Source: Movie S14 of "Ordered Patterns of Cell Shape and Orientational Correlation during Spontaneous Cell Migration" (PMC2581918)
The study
The authors film single Dictyostelium discoideum cells moving without chemoattractant or nutrients, in vegetative and starved states, trace the cell outline over time, and ask how shape changes relate to movement and what PI3-kinase (PI3K) and the phosphatase PTEN do in this.

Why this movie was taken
It is the example of a starved cell in which both enzymes are targeted: a pten-null mutant (AX-2 background) treated with the PI3K inhibitor LY294002 (100 µM, added 30 min before recording). Cells were starved for 6-7 h. The methods say LY294002-treated cells were covered with a thin agarose sheet to prevent detachment. Single panel, phase contrast, 20x objective, background flattened; no fluorescent marker is described for this recording. The methods give 1 frame per second; 500 frames would be about 500 s. No clock or scale bar is visible in the frames supplied.

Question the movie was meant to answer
How do the outline, protrusions and position of a starved cell change over time when PTEN is absent and PI3K is inhibited?

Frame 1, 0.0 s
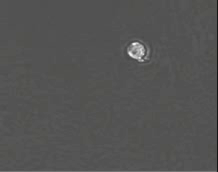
A starved Dictyostelium amoeba crawls by polymerising branched actin under the membrane to push out pseudopods, while myosin II contracts the rear and sides. In work on wild-type cells, PI3K makes PIP3 at the front, where it promotes actin assembly, and PTEN removes it from the sides and rear. After 6-7 h of starvation such cells usually become elongated and polarised. This cell lacks PTEN, so PIP3 should be cleared poorly, but LY294002 should also limit its production. The experiment therefore asks whether a cell with both arms of the PIP3 circuit disrupted can still organise protrusions and move, with no chemoattractant to guide it.

At the start the cell is compact and nearly round, without the long front-to-rear axis expected at this stage, so its polarity looks weak. Its cortex is not uniform, though: two short, narrow projections emerge close together from one side of the body, which suggests local actin activity. They could equally be retraction remnants at a tail, and one frame cannot tell front from back. The granular interior is probably vesicles and organelles, and the darker patch may be a vacuole or the nucleus. The pale rim, strongest along one flank, is probably phase halo rather than a lamella, since the study's treated vegetative pten-null cell has a similar rim on the same side.

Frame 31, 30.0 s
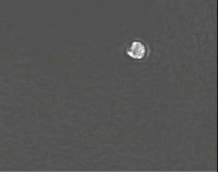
The cell withdraws its protrusions and, on the far side, loses granular cytoplasm from a pocket under its margin, all without travelling. The two narrow projections shorten into a single small nub by about 10 s and are gone by about 15 s, leaving that side smoothly rounded. They were therefore retracting, probably as their actin disassembled and cortical tension, helped by myosin II, drew them in. Whether they began as pseudopods or as a tail attachment remains open.

On the roughly opposite flank, a grey area already present at 15 s darkens, reaches the edge at about 24-26 s and becomes an apparent notch beside a pointed corner. A faint margin still bridges the gap, so the membrane has probably not folded inward. A vacuole lying against the membrane, or a thin region emptied of organelles, would look like this. The body hardly shifts: cortex and cytoplasm can rearrange locally within seconds with both enzymes targeted, but so far that activity is not coordinated into a front and rear that move the cell.

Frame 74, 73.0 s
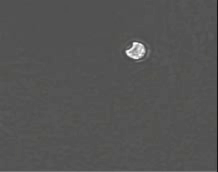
The cell maintains a clear pocket under its margin instead of extending a pseudopod there or stepping forward. The granular cytoplasm bordering the pocket smooths by about 60 s into a concave arc between two corners, and one corner creeps slightly outward while the body stays in place. The fringe outside the cell keeps its convex course across the pocket, although the granular edge has retreated by more than a tenth of the body width. The membrane is therefore probably not indented, and the faint crescent in the gap lies inside the cell.

A large vacuole at the membrane fits best, with a thin, organelle-poor sheet still possible. Its persistence over about 40 s suits a contractile vacuole: in other Dictyostelium cells, placed in water, these lasted about 100-120 s on average before expulsion [PMC7262877]. A macropinocytic cup seems unlikely, since cells lacking five PI3Ks formed none in other work [PMC7614961].

The opposite side is briefly angular, from about 46 to 64 s, then rounds again. Shape changes thus remain small and local, with no sustained front.

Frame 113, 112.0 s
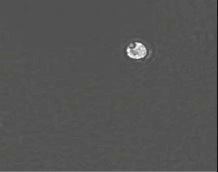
The cell rounds up the clear pocket into a distinct compartment beneath its margin, while its body stays almost in place. The pocket keeps its open arc until about 86 s. It then deepens and narrows, and by 106-112 s the flanking cytoplasm curves around a pale, dark-rimmed disc that still touches the edge. The pointed corner has drawn in and rounded, so the granular body is now nearly a smooth oval.

A vacuole pressed against the membrane would round up in this way as it fills and as cytoplasm closes around it, and the convex outer fringe still passes outside the disc. A contractile vacuole is therefore the most likely identity. Actin-driven lips enclosing medium remain possible, because loss of PTEN could preserve residual PIP3, but PI3K inhibition makes that less expected. Phase contrast cannot show whether the compartment is sealed or what it contains. In each case the rearrangement stays local and produces no sustained front.

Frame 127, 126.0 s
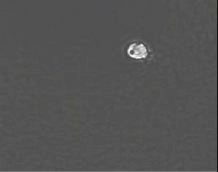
The cell probably discharges the vacuole at its edge, while a separate compartment fills deeper inside. The pale disc shrinks against the margin from 115 s and is gone by 118 s, with granular cytoplasm where it lay and only a small notch left in the nearby edge. The interior dark spot is already faintly visible beside the disc at 113-114 s, so it is not the disc carried inward; it darkens and widens through 126 s.

Slow growth followed by loss within about 3 s while in contact with the membrane is what a contractile vacuole expelling water would produce, with another bladder then filling. Without a vacuole marker, cytoplasm refilling a thin region or a collapsing cup remains possible.

From about 121 s, the flank away from the spot becomes more angular, and its smooth pale rim breaks into faint, irregular extensions by 126 s. These may be thin actin-based protrusions, though phase fringes complicate the reading. The body barely shifts, so any new front is not yet producing clear travel.

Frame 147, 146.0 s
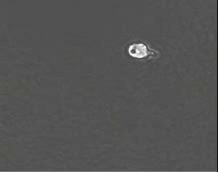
The cell now builds one clear protrusion, from the flank that had turned angular and on the side away from the internal compartment. Fine, forked-looking extensions lengthen from 129 to 139 s. By 143-146 s they resolve into one narrow, organelle-poor projection reaching nearly half a body width, with a small bright bead inside and the body tapering into its base. The faint irregular extensions I hedged on were therefore probably real. Actin polymerisation is the likely driver, and the bead may be a vesicle or thicker cytoplasm entering behind the advancing edge. A smooth pressure-driven bleb would usually appear faster and rounder. Local protrusion evidently remains possible with PTEN absent and PI3K inhibited, although the drug may leave residual PIP3.

The body has moved only marginally, about a tenth of its width toward the protrusion, so it is not yet crawling. Meanwhile the internal compartment widens, as a filling contractile vacuole would, and the nearby edge notch smooths out.

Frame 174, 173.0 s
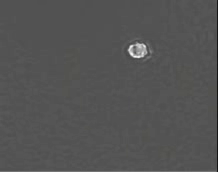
The cell abandons its one clear protrusion without having travelled. The projection keeps its length through about 158 s, its bead brightest at 150-155 s, while the body end behind it is already rounding. It then thins and shortens and is essentially gone by 168 s, leaving only a faint rim that is mostly phase halo. Actin at the tip probably stopped growing and disassembled while cortical tension drew the membrane back. The projection may never have gripped the substrate firmly, or the cell could not reinforce it into a front. It existed for about 40 s in all, so it lasted long enough to be used but was not.

Separately, the internal compartment, which had widened for about 40 s, is still sharp at 152 s and gone by 155 s, with no matching outward bulge. This second abrupt loss after gradual widening strengthens the contractile-vacuole reading; smaller dark patches nearby at 173 s could be bladders refilling. The outline now carries only small corners and points, so cortical activity looks scattered, with no dominant front.

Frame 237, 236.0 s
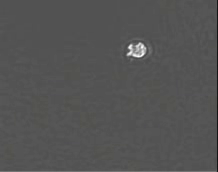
The cell switches its activity from one flank to the other, still without travelling. Beside the flank that lost the earlier projection, the margin becomes straighter, angular and set farther from the granular body through 194-204 s, and the body points a corner toward it. It then falls back to a smooth halo by 226-236 s. Halo alone should not move outward while the body stays put, so a thin, organelle-poor actin sheet probably spread there and withdrew.

On the opposite side, grey pockets clear of granules appear from about 186-190 s and enlarge. By 236 s they separate two blunt lobes at the edge, with another pocket farther round. The outer fringe stays convex across that second pocket, which suggests a vacuole or organelle-poor cytoplasm under the membrane rather than an open cup. The lower lobe is different: from about 228 s it extends past the former outline as a short projection, so actin is probably pushing it out. The cell thus makes protrusions at changing sites, but none has become a lasting front.

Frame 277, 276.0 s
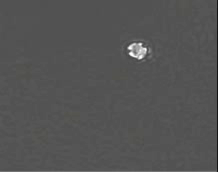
The cell empties one pocket, withdraws a projection and opens a new pocket nearer the flank that made the earlier protrusion. By 239-245 s the pocket farther round the edge has narrowed to a small pale disc with a dark rim, touching the margin, and between 246 and 249 s it is gone. This repeats the disc lost at about 117 s, and a contractile vacuole discharging at the membrane explains both more simply than folding lobes. The gap between the two lobes also largely fills, and the short projection is drawn back into a blunt corner by about 250 s.

As the disc goes, a new notch-like pocket opens in the neighbouring edge and stays through 276 s, while the gap between the lobes reopens and a broad grey interior area spreads, perhaps a refilling vacuole system. The flank beside the new pocket turns angular, and its faint rim breaks into bright patches by 276 s. A similar pattern preceded the earlier projection, so a thin actin sheet or fine extensions are probably emerging, though phase fringes could contribute. The body stays put: activity recurs on opposing sides without a dominant front.

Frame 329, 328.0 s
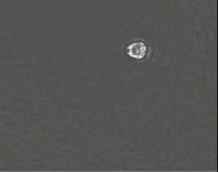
The cell calls off another attempt at protrusion and abruptly fills a pocket at its edge, again without travelling. The bright patches beside the previously active flank gather into a short, irregular extension around 285 s, spread into a fainter patch by 293 s, and settle into a smooth band by 302 s. I expected this pattern to precede a larger projection, but here it did not. A thin actin sheet probably formed briefly and withdrew, leaving mostly phase halo.

The notch-like pocket above that flank lasts about 80 s, almost unchanged through 326 s, and then fills within a second or two at 327-328 s, leaving a smooth edge. Long persistence and sudden loss again suit a contractile vacuole emptying at the membrane; cytoplasm surging into a thin region could look similar. On the opposite side, the gap between the lobes shallows, and by 328 s the body tapers around a small dark spot there, perhaps another vacuole at the membrane. The grey interior area resolves into several dark patches, possibly other bladders. The cell keeps rearranging its cytoplasm and cortex, but still establishes no lasting front.

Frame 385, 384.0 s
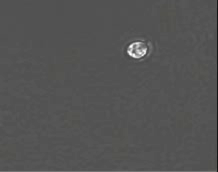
The cell makes and abandons another narrow protrusion, this time from the edge between its tapered end and its rimmed flank. The dark spot at the tapered end disappears over about 333-336 s, another quick loss that a vacuole emptying would explain, leaving a pointed tip that rounds by 347-356 s. As that tip withdraws, a thin process appears at the new site by 344-347 s. At 356 s it is longer and looks forked, with the body drawn into its base. It thins to a single strand by 365 s and is gone by about 370-375 s.

Its lifetime, roughly 25-30 s, is of the same order as that of the earlier projection, so actin can probably start a protrusion here but not reinforce or anchor it. Meanwhile a dark pocket opens at the rimmed flank from about 346 s. It does not refill: by 374-384 s its notch-like mouth is less distinct, but a broad grey area persists beneath the margin, as a filling vacuole or organelle-poor cytoplasm would. The body ends as a nearly smooth oval in place, again without a lasting front.

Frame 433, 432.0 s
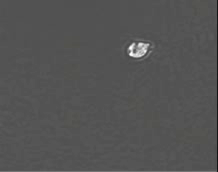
The cell stays without protrusions for about 40 s, empties a large compartment, and then restarts protrusion on the same flank. Through 424 s its outline remains a nearly smooth oval. Inside, the grey area beneath the rimmed flank condenses by 408-413 s into a dark, sharply bounded compartment against the margin. It collapses over about 414-417 s and granular cytoplasm takes its place, while a smaller dark patch remains beside it. Slow filling and rapid loss at the membrane again fit a contractile vacuole discharge, and the intact outline argues against a surface fold.

From about 425 s one end of that flank sharpens, and by 432 s it is a pointed corner with the smooth rim beside it broken by faint extensions. Cytoplasm moving into the corner, behind fresh actin assembly, would explain this. The discharge came about 10 s earlier at the same flank, but one coincidence cannot show that it released or triggered the protrusion. The remaining dark patch reaches the neighbouring edge at about 426 s and looks like a deep notch by 432 s, probably a vacuole or organelle-poor cytoplasm under the membrane.

The body has barely moved. Protrusion here comes in intermittent bursts, still without a lasting front.

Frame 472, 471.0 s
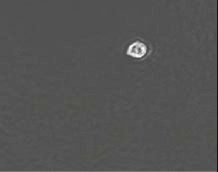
The cell aborts the burst that began on its rimmed flank and pulls back into a compact body, again without travelling. The corner on that flank is still sharp at 438 s, blunts by 445 s and rounds off by 458-464 s, while the faint extensions beyond it give way to a smooth band. Actin there probably stopped growing, and cortical tension drew the cytoplasm back.

The deep notch shallows by 445 s and is gone by about 452 s without leaving a distinct compartment; this slower filling fits cytoplasm returning to a thin region better than a vacuole discharge. A dark gap at the opposite edge fills faster, at about 449-452 s, leaving a nick, and that end then sharpens into a small point by 464-471 s. A second small peak rises at 463-464 s on the upper edge, close to where the notch had been. Both could be weak new protrusion or membrane attachments left as the body rounds.

Dark patches, possibly vacuoles, now sit centrally within a ring of cytoplasm. Activity has again shifted sides without establishing a front.

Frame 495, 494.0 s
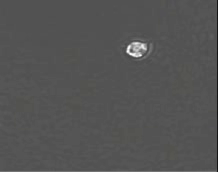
The cell shifts its cortical activity across the body once more, relaxing its small points and raising a new corner at one end of the rimmed flank. The peak on the upper edge flattens by about 482 s, and the sharper tip opposite the rim blunts by 490-494 s without growing. That tip therefore looks more like a membrane attachment or a stalled protrusion than an early pseudopod. The new corner is visible by 490 s and sharper at 494 s, probably through fresh actin assembly with cytoplasm moving in behind it.

Beside that corner, the flank loses its dense, granular edge and turns grey, as if organelles had withdrawn from a thin region or a vacuole lay against the membrane. The central dark patches rearrange around a pale ring, perhaps a vacuole, with no clear discharge.

The cell ends almost where it began. With PTEN absent and PI3K inhibited, this one cell still starts protrusions repeatedly, but none has become a lasting front.

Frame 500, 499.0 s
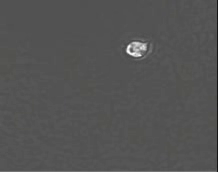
The cell draws the new corner on its rimmed flank out into a short, tapering point, so the recording ends with another protrusion just under way. The point lengthens over these 5 s toward the pale rim, and the upper edge beside it becomes slightly concave. Fresh actin assembly at the tip probably drives this, although tension in the neighbouring cortex could sharpen the corner too. The opposite tip rounds off further, which strengthens the reading of it as a relaxing attachment or stalled protrusion.

The central pale ring loses its definition without a clear discharge, so it may have been cytoplasm arranged between dark patches rather than a vacuole. The patch near the rounded end becomes a clearer curved gap. The grey region of the flank persists, still either organelle-poor cytoplasm or a vacuole.

The body has not advanced, and the movie stops too soon to show whether this point would have been withdrawn like the others.

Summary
A crawling Dictyostelium amoeba must couple actin-driven protrusion to adhesion and myosin-based contraction, usually along one front-rear axis. In wild-type cells, PI3K and PTEN help bias where protrusions form. This starved cell, with both targeted, kept making protrusions and rearranging its cytoplasm but established no lasting axis.

It withdrew two small projections by 15 s. A narrow protrusion grew from 129 s, reached nearly half a body width by 146 s, and was gone by 168 s. A thin sheet probably spread beside the same flank at 194-204 s, then a lobe extended on the other side at 228-246 s. Briefer extensions followed near 285 s and at 344-370 s. After a quiet period to 424 s, a corner formed by 432 s and withdrew by 464 s; another was lengthening at 499 s. Between and during these cycles, clear compartments enlarged beneath the margin and vanished within seconds, most plainly at 115-118, 152-155, 246-249 and 414-417 s. Actin assembly, cortical tension and vacuole discharge are the likely processes, but none was imaged with a marker.

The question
The movie answers this partly. This cell's outline alternates between a smooth oval and an angular or lobed body; its protrusions are short, usually withdrawn within about 20-40 s, and shift among sites. Several apparent notches are probably clear pockets inside a convex margin, so tracing only the granular body would exaggerate the shape change. The body never strays more than about 0.2 of its own width and ends about 0.15 from its start. Protrusion can therefore start under this treatment without producing travel.

Other single examples from the study help place this. A starved wild-type cell crosses more than ten body widths in 300 frames, whereas a starved pten-null cell without LY294002 also stays put, yet extends several large pseudopods at once. A treated starved wild-type cell moves about a third of a width, and a treated vegetative pten-null cell just over one width in 600 frames. Loss of PTEN or PI3K inhibition alone can thus accompany poor travel, and the small rounded form here goes with the drug recordings. Residual PIP3, LY294002 off-target effects, the agarose sheet, weak adhesion or cell health could still contribute.

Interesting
1. The cell probably runs a contractile vacuole cycle. At least four compartments persisted for tens of seconds and then disappeared within about 3 s; the abrupt losses at 327-328 and 333-336 s may be two more. Contractile vacuoles in other cells, in water, lasted about 100-120 s on average [PMC7262877]. Confidence is moderate to good. A dajumin-GFP marker and added osmolyte, which should slow filling and discharge, would test this.

2. Protrusion came in bursts, often returning to one flank, with about 40 s of quiet before 425 s. An excitable actin network with a local memory, as proposed for other Dictyostelium cells [PMC3310873], or a lasting adhesion could explain this. The bursts are clear, but the site preference is uncertain from one cell, and phase halo is strongest on that flank. LimE-GFP with interference reflection imaging across many cells, with and without the overlay, would separate actin bursts from adhesion.

3. The corner at 425-432 s formed on the flank where a compartment had collapsed about 10 s earlier. Discharge might free space or alter local tension, or the timing may be chance. Confidence is low, since the other discharges were not followed so closely by protrusion at the same site. Imaging vacuole and actin markers together over many discharges would show whether the two are linked.

